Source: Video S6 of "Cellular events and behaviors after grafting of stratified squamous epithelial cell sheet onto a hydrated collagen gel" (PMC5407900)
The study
The authors grow normal human epidermal keratinocytes (NHEK) into stratified sheets on temperature-responsive inserts, detach them by cooling, place them on type I collagen gel as an in vitro model of grafting onto a wound bed, and follow the behaviour of the sheet and its layers.

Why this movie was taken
Here the gel also contains embedded normal human dermal fibroblasts (NHDF, 1.0 × 10^5 cells per mL), to imitate connective tissue; other movies use gel without fibroblasts. Single-panel time-lapse phase-contrast microscopy, 2–4 days after grafting. No fluorescent marker or stain is described for the time-lapse, so colours in the image do not report a protein. The sheet has basal and upper layers and lies on the gel surface; the fibroblasts are in the gel. The black side bars are not part of the specimen. Frame interval and scale are not given, and no clock is printed.

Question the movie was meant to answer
How do the grafted sheet and its cells behave over this period when the gel contains fibroblasts?

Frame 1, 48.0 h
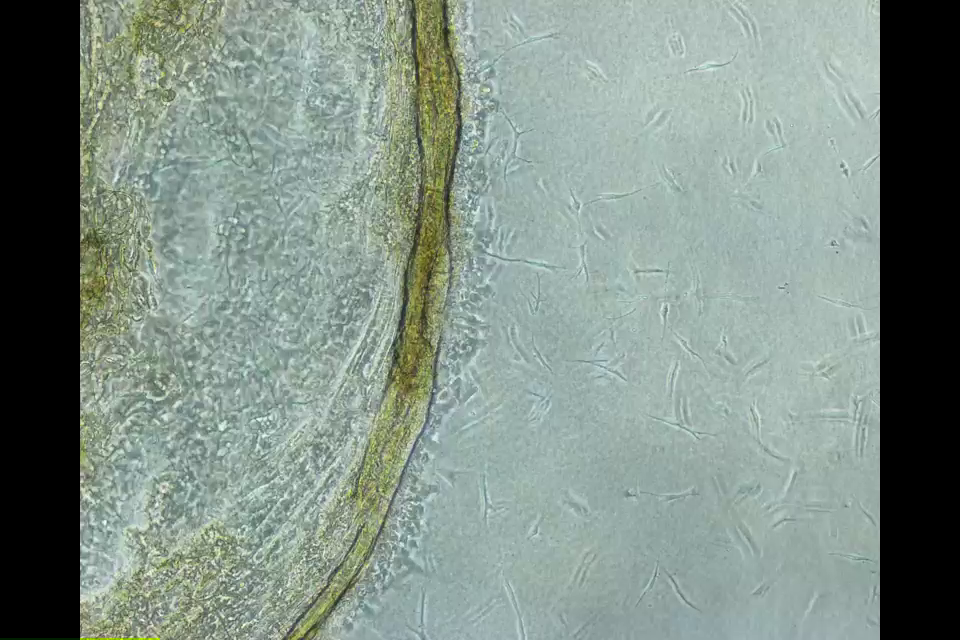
A stratified sheet of human keratinocytes lies on a collagen gel seeded with dermal fibroblasts, a stand-in for epidermis grafted onto a wound bed. In epidermis, basal keratinocytes grip the matrix through integrins, divide and can migrate, while the layers above differentiate, stay bound by desmosomes and are eventually shed. Detaching the sheet gives it a free edge, and in wounds such an edge prompts basal cells to crawl out over collagen. Fibroblasts can support this with growth factors such as KGF, and they also pull on and remodel the matrix. The movie asks how the sheet and its layers behave with these neighbours present.

Two days after grafting, the edge already seems to be active. A narrow fringe of small, loosely packed cells lies on the gel beyond the thick, dense band at the sheet margin; these are probably basal keratinocytes that have begun to move out. The band itself is probably upper layers that have curled or retracted into a fold, since so much material is stacked there, and the streaks in the sheet behind it suggest tension. In the open gel, the fibroblasts are spindle-shaped or branched and sit at several depths, so they have spread within the collagen. A few already lie close to the fringe.

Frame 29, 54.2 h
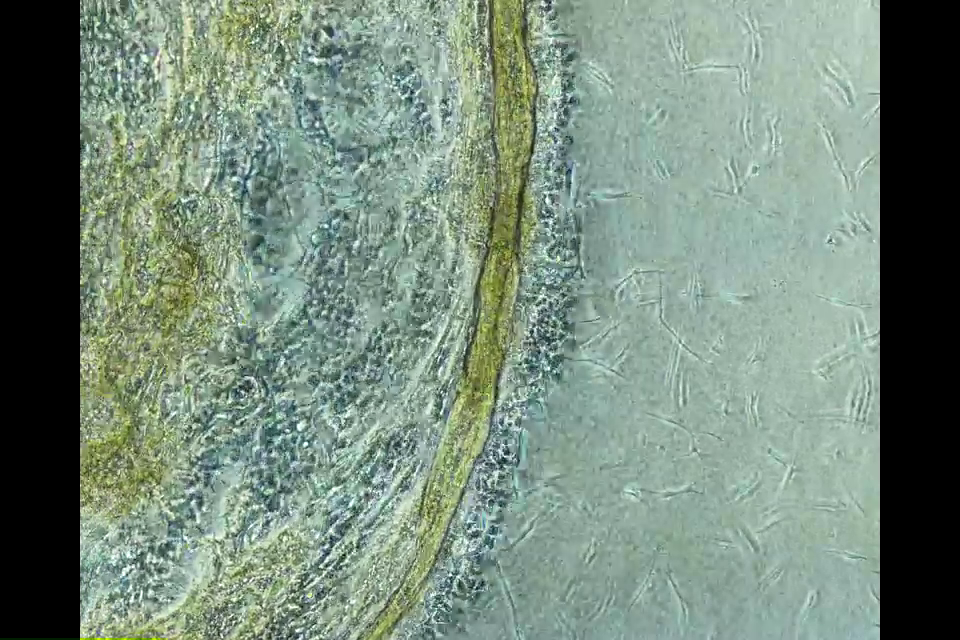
The graft is advancing over the gel, but its interior sets off faster than its margin. At first the thick marginal band covers only about 60% as much ground as the layers deep behind it; it then speeds up and matches them by the end, while the interior hardly changes pace. The tissue behind the band is therefore slightly compacted. Crowding from behind, or basal cells already crawling under the interior, probably presses on a margin that is slow to move, until the margin gains traction of its own. In cultured keratinocyte sheets, coordinated locomotion can arise throughout the sheet without a wound edge [PMC6131553].

The basal fringe widens by about a quarter and becomes a more continuous, multi-cell front, so its cells gain slightly on the band. They probably pull with integrin-based adhesions and actin-driven protrusions, while desmosomes couple the layers. Most fibroblasts in the open gel stay put, even just ahead of the edge, which argues against stage drift or gel contraction carrying the sheet. The front now covers places where fibroblasts were visible, probably passing above gel-embedded cells.

My earlier idea of a retracting margin does not fit this interval: the band rides forward. The stronger cell outlines partly reflect changing image quality, so they are weak evidence for differentiation or proliferation.

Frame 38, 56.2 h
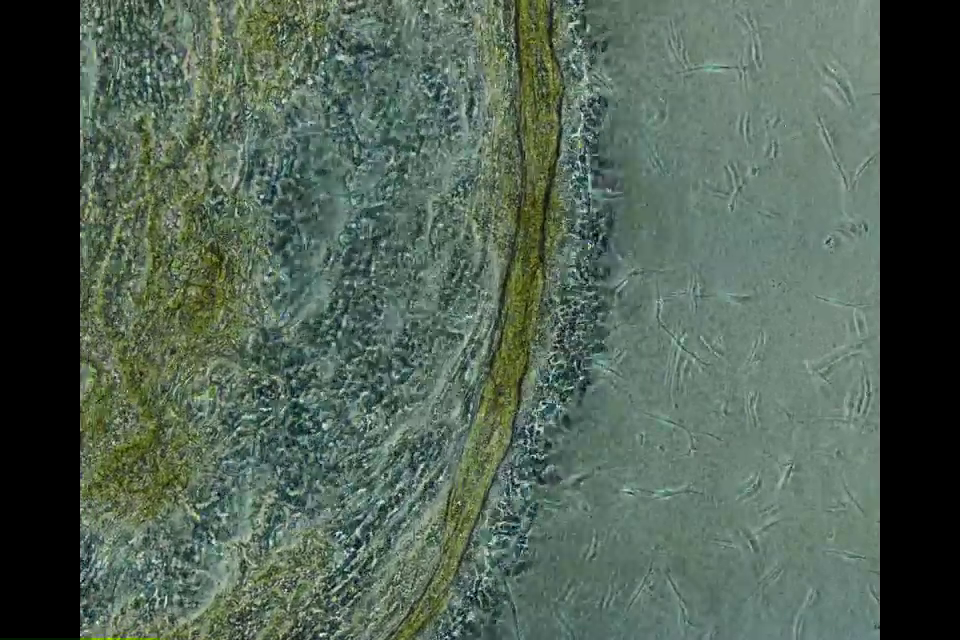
The graft keeps advancing over the collagen, now almost as one coherent unit. The marginal band, the basal fringe and mottled upper-layer material deep behind the edge shift outward by similar distances. The fringe therefore hardly widens, and its earlier gain on the band has largely paused. No obvious stretching opens between front and interior, so cell junctions probably transmit force through the layers while basal cells beneath the sheet help crawl. The sheet hides those cells, so this is inference; outward pushing by the crowded interior could also contribute.

The front is uneven: small cells project at several points, and vague dark fringes just ahead could be thin lamellipodia or an optical edge effect. It reaches or passes over more fibroblast sites, yet a branched fibroblast just ahead keeps its place and shape. Keratinocyte traction therefore does not visibly drag the nearby gel, and these frames show no mass fibroblast movement toward the graft. The late darkening is an illumination change, not differentiation.

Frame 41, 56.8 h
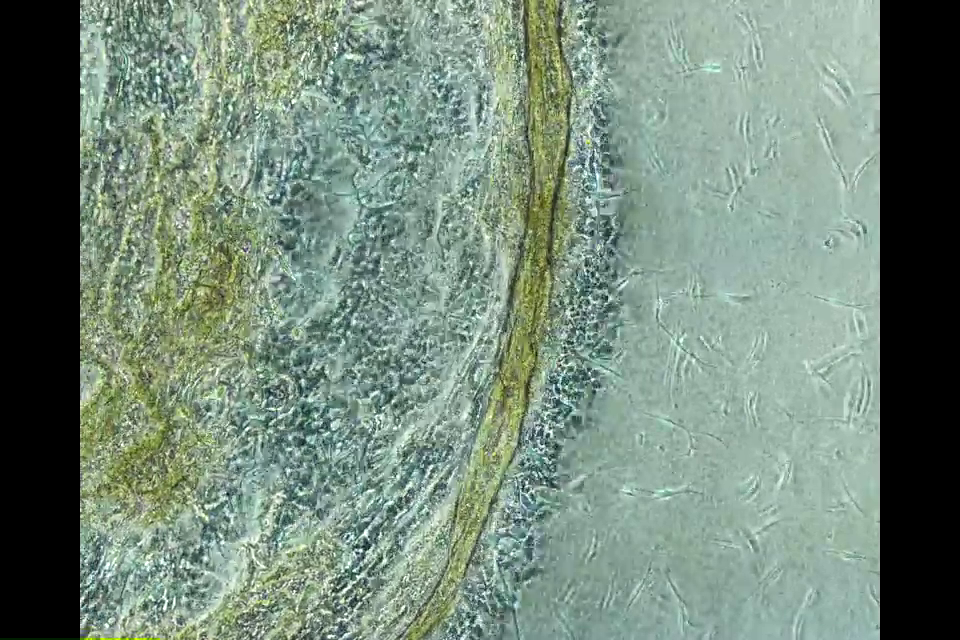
The graft takes another short step outward as a unit. The marginal band, the basal fringe and landmarks in the stratified interior shift by similar amounts, so no stretch opens between layers and the fringe does not clearly widen. Fibroblasts in the open gel keep their positions, which again rules out a stage shift and any visible drag on the surrounding collagen. This supports junction-coupled layers carried by basal-cell traction, probably including cells hidden under the sheet.

The apparent freeze is not a pause in crawling: each recorded image is held for three frames, so the whole interval holds one new image and one step, covering about 40 minutes. That step matches those just before it, so the cells are crawling steadily, although without a scale their true speed is unknown.

One fibroblast well ahead of the front seems shorter and brighter, but its process ends abruptly, so image compression is more likely than retraction. Large outlines now visible in the interior may be flattened upper-layer cells, but the brightening could have revealed them, so they are not evidence of new differentiation.

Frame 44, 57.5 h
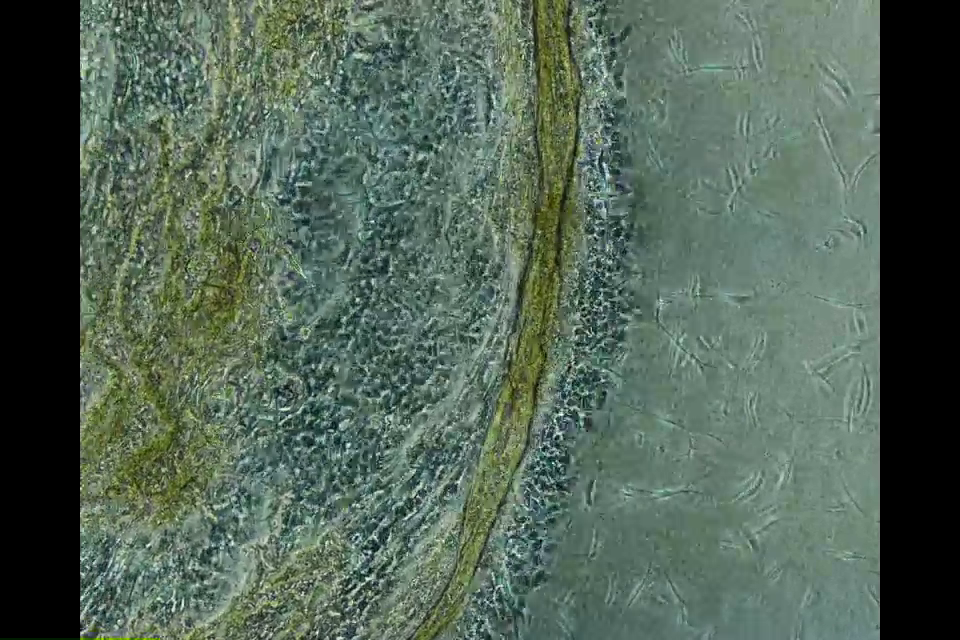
The graft is still advancing over the collagen as one mechanically coupled sheet. A whorl, a bright sliver and mottled patches deep in the stratified interior move outward about as far as the marginal band and basal front, and keep their spacing. With no stretch lagging behind the edge, leader cells are probably not towing a passive sheet; submarginal basal cells probably share the traction, with desmosomes carrying the upper layers. Outward pressure from the crowded interior could produce the same pattern.

The fringe keeps nearly the same width and covers a little more gel, reaching fibroblasts at its margin, while most fibroblasts beyond it hold their places. The one that looked shortened again shows the long process reaching its neighbour that it had before, so it had not retracted. Just ahead of the lower front, an elongated cell that lay obliquely is replaced by one lying parallel to the front and slightly farther out; this is probably the same fibroblast reorienting or being nudged. The large interior outlines fade as the image darkens, so they say nothing about differentiation.

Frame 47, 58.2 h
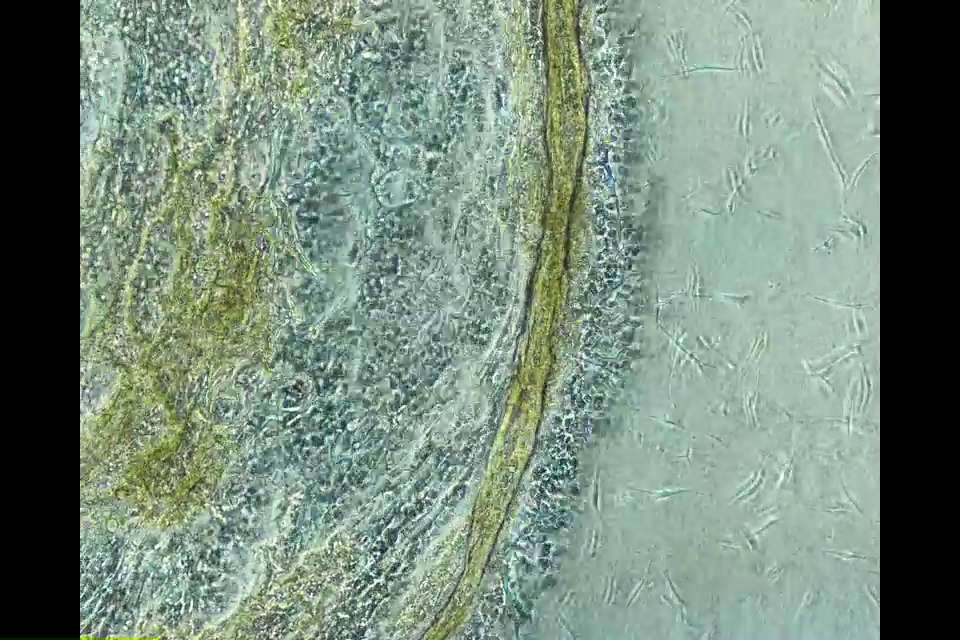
The graft takes another small step over the collagen, still as a coupled multilayer. The marginal band, a bright sliver and even the deepest dense patches shift outward by the same distance, and the basal fringe moves at least as far. Front cells are therefore not breaking away from the layers they probably help carry, and no stretch shows behind them.

Most fibroblasts beyond the edge, including branched ones almost touching the front, keep their places and general shapes. One slender cell lying parallel to the lower front is an exception: it moves outward with the sheet, about three-quarters as far. It is probably a fibroblast at the gel surface being pushed by the front or crawling just ahead of it, although a detached keratinocyte is possible. Deeper fibroblasts are not hauled along, so keratinocyte grip is probably balanced locally at the collagen surface. Any growth-factor support from fibroblasts would be invisible here.

The step, about 40 minutes, matches the last ones, so crawling continues steadily. A large rounded outline in the interior reappears as the light brightens, probably a flattened upper-layer cell that was already there.

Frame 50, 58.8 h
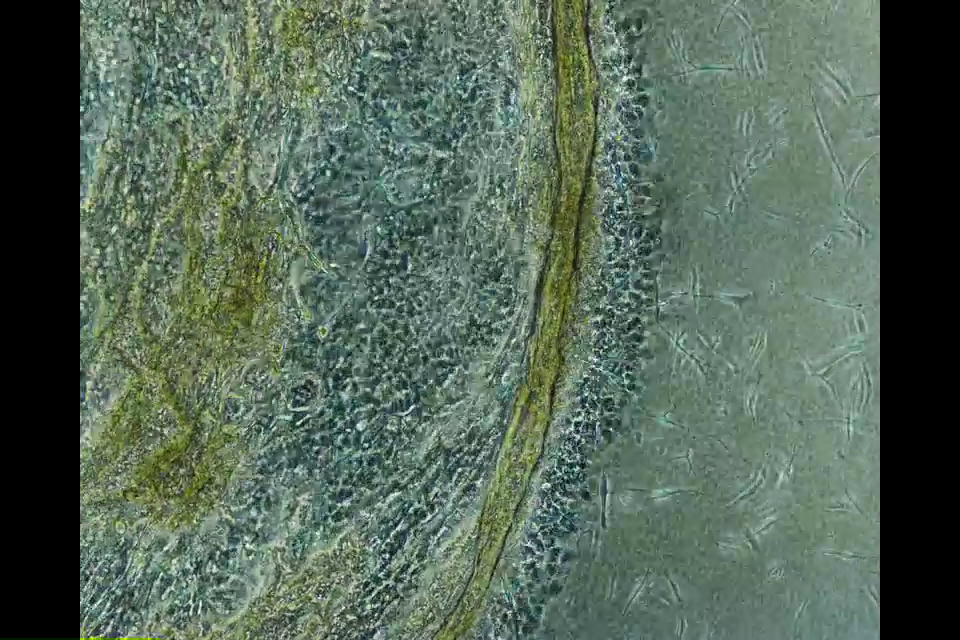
The graft keeps moving outward over the collagen, and even its deep interior keeps pace. The dense patches far behind the edge, the whorl and the sliver shift about as far as the marginal band and front, with nearly unchanged spacing. This fits layers held together by junctions and moved by traction spread among basal cells, although crowding pressure remains possible.

The fringe stays about as wide and now shows closely packed, polygonal cells, so the front is probably advancing as a cohesive epithelium rather than scattering. The darker light makes these outlines easier to see, so they do not show that junctions have just formed.

Most fibroblasts hold still. The slender cell beside the lower front moves outward again, this time almost as far as the sheet, and stays parallel to the edge. Two such steps make a focus change unlikely: the front is probably pushing it over the gel surface, or it is crawling ahead. A small rounded body now clearer in the interior may be a loosening upper-layer cell or debris; shedding is not established.

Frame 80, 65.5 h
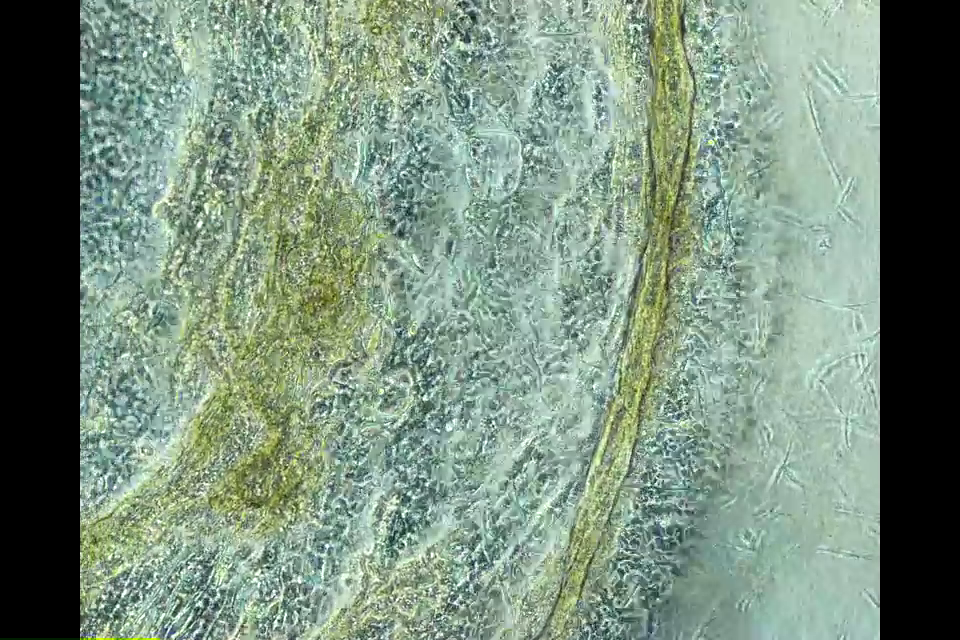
The graft keeps crawling outward, and its basal front is now gaining on the layers behind it. The fringe widens as the marginal band advances, and its outer rim turns hazy, probably because leading basal cells are flattening and spreading as they grip collagen, though focus may contribute. Fibroblasts farther out hold their places while those near the old edge disappear beneath the fringe, so the gel is not carrying the sheet. The slender cell that had moved ahead of the lower front takes one more step outward and is then lost at the advancing edge.

The interior follows but now lags: the dense patches cover about nine-tenths of the band's distance, the first measurable front-to-back stretch, so crowding pressure from behind becomes less likely as the main driver. Their rear border moves steadily into view, exposing smaller, closely packed cells behind it. The dense material is therefore probably patchy, folded or thicker upper layers riding on a more continuous lower epithelium, rather than a uniform cover.

The band advances by nearly equal steps throughout, while the deepest tissue slows a little. The large interior outlines sharpen with the light and do not establish differentiation.

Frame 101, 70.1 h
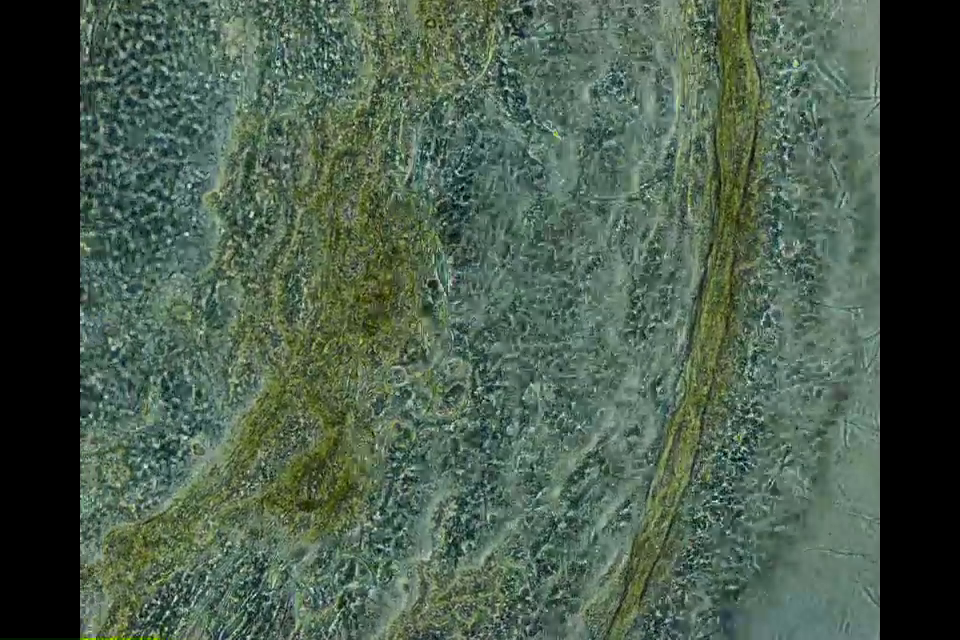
The graft keeps advancing steadily, and its leading basal keratinocytes gain further on the layers they carry. Along the upper and middle edge, the fringe widens as its front moves farther than the marginal band; near the lower edge the gain is smaller. Its outer part is hazy and probably thin. Fibroblasts it has reached remain faintly visible at their old positions, supporting the idea that keratinocytes pass over gel-embedded neighbours without dragging or displacing them.

The interior still follows, but the rear border of the dense upper material moves somewhat less than the band, while its darker central patches nearly keep pace. This mild lengthening suggests the layers are being pulled forward, so basal traction toward the edge now looks more likely than crowding pressure as the main driver, although local rearrangement could contribute.

The large rounded outline in the interior no longer returns clearly with brighter light. That upper-layer cell may have loosened or changed shape, but altered focus is equally possible.

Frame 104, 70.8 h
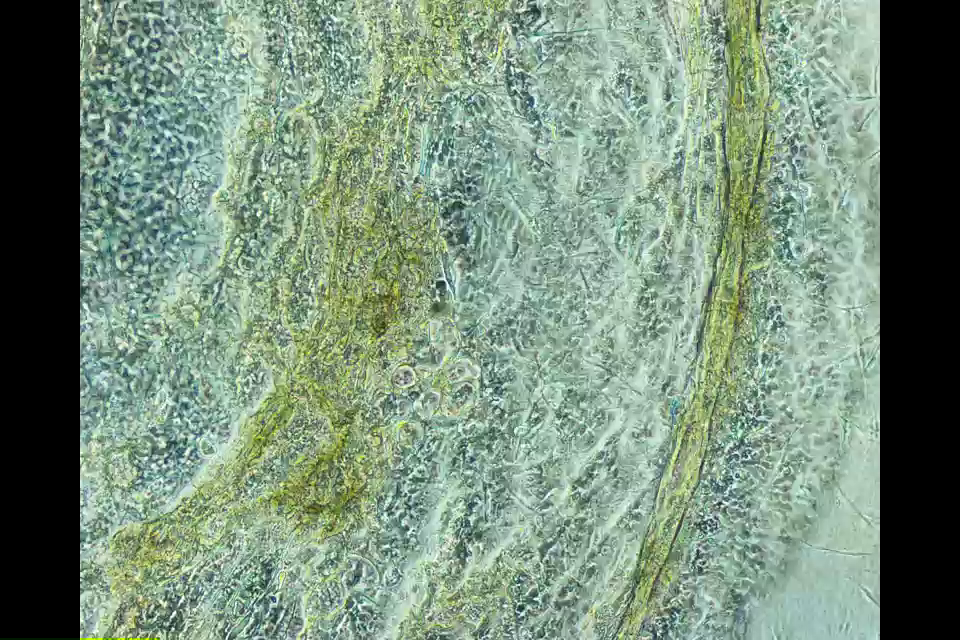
The graft takes another short step over the collagen, and it lengthens as it goes. The basal fringe moves farthest, the marginal band less, and the rear border of the dense upper material only about four-fifths as far as the band. The yielding between front and interior therefore shows even within this single step of about 40 minutes, and fits basal traction that is strongest toward the edge and passed backward through junctions.

Fibroblasts near and ahead of the front hold their places. Thin, spindle-like lines are now visible through the thinner sheet between the dense material and the band. Some are probably fibroblasts in the gel below, which would fit keratinocytes having passed over them without clearing them away.

The outer fringe resolves into many closely spaced cells, supporting a cohesive front rather than scattered single cells. A cluster of large rounded outlines beside the dense material also sharpens, so the fading I noted earlier was weak evidence for loosening; these may be upper-layer cells, but shedding remains unproven.

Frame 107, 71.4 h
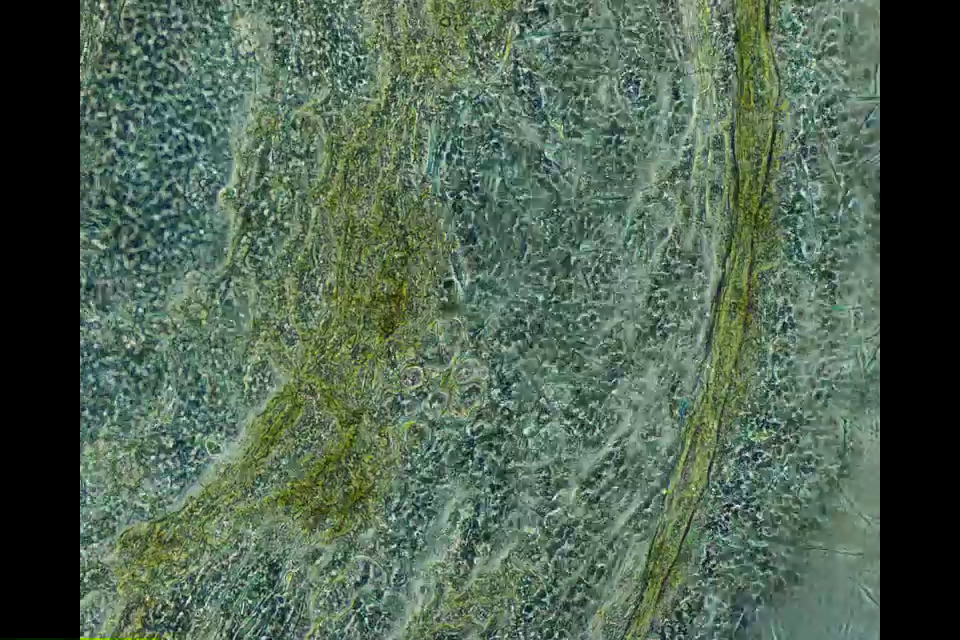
The graft moves another short step outward over the collagen, with its layers still joined but yielding. The marginal band moves farthest, the thinner sheet behind it a little less, and the rear border of the dense upper material about four-fifths as far. This repeats the previous step almost exactly, so the lengthening is sustained: the layers are probably being pulled from the front, with cell junctions passing basal traction backward.

Between the dense material and the band, the thinner sheet now resolves into closely packed small cells with no gaps. It therefore seems to stay a continuous epithelium while it advances, although the dimmer light makes the outlines clearer, so they do not show new cells or junctions. The spindle-like lines are harder to see there, which does not mean fibroblasts have left.

Fibroblasts at and beyond the front keep their places, so the gel still shows no visible drag.

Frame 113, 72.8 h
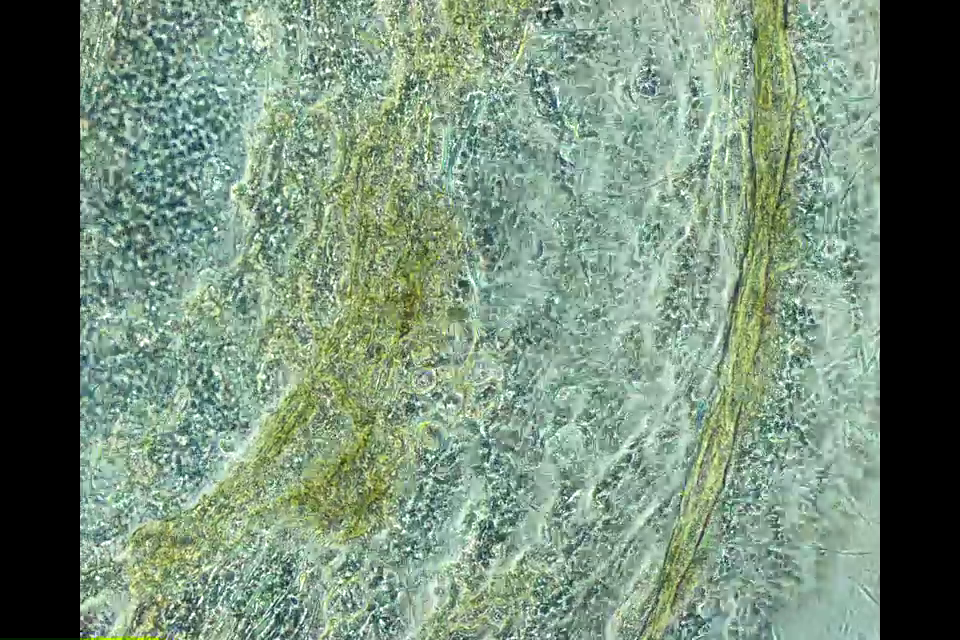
The graft continues outward, and its layers lengthen slightly from back to front. The marginal band and the speck beside it advance farthest; the whorl, the rounded cells and the dense upper material follow a little less, and their rear border least, at about three-quarters of the band's distance. This graded lag strengthens the view that basal traction is strongest toward the edge and reaches the interior through junctions, with some give. Pure pushing from behind would tend to compress the sheet instead.

The small, closely packed cells exposed behind the rear border move about as far as the border itself. The dense upper material is therefore not visibly sliding over its lower neighbours here: upper and lower cells travel together, probably held by desmosomes.

The advance comes in two similar steps, one in dimmer and one in brighter light, so crawling continues through the interval; the deepest tissue has slowed more than the band. The paler interior is the light change, not thinning. Fibroblasts still visible at the front hold roughly the same positions.

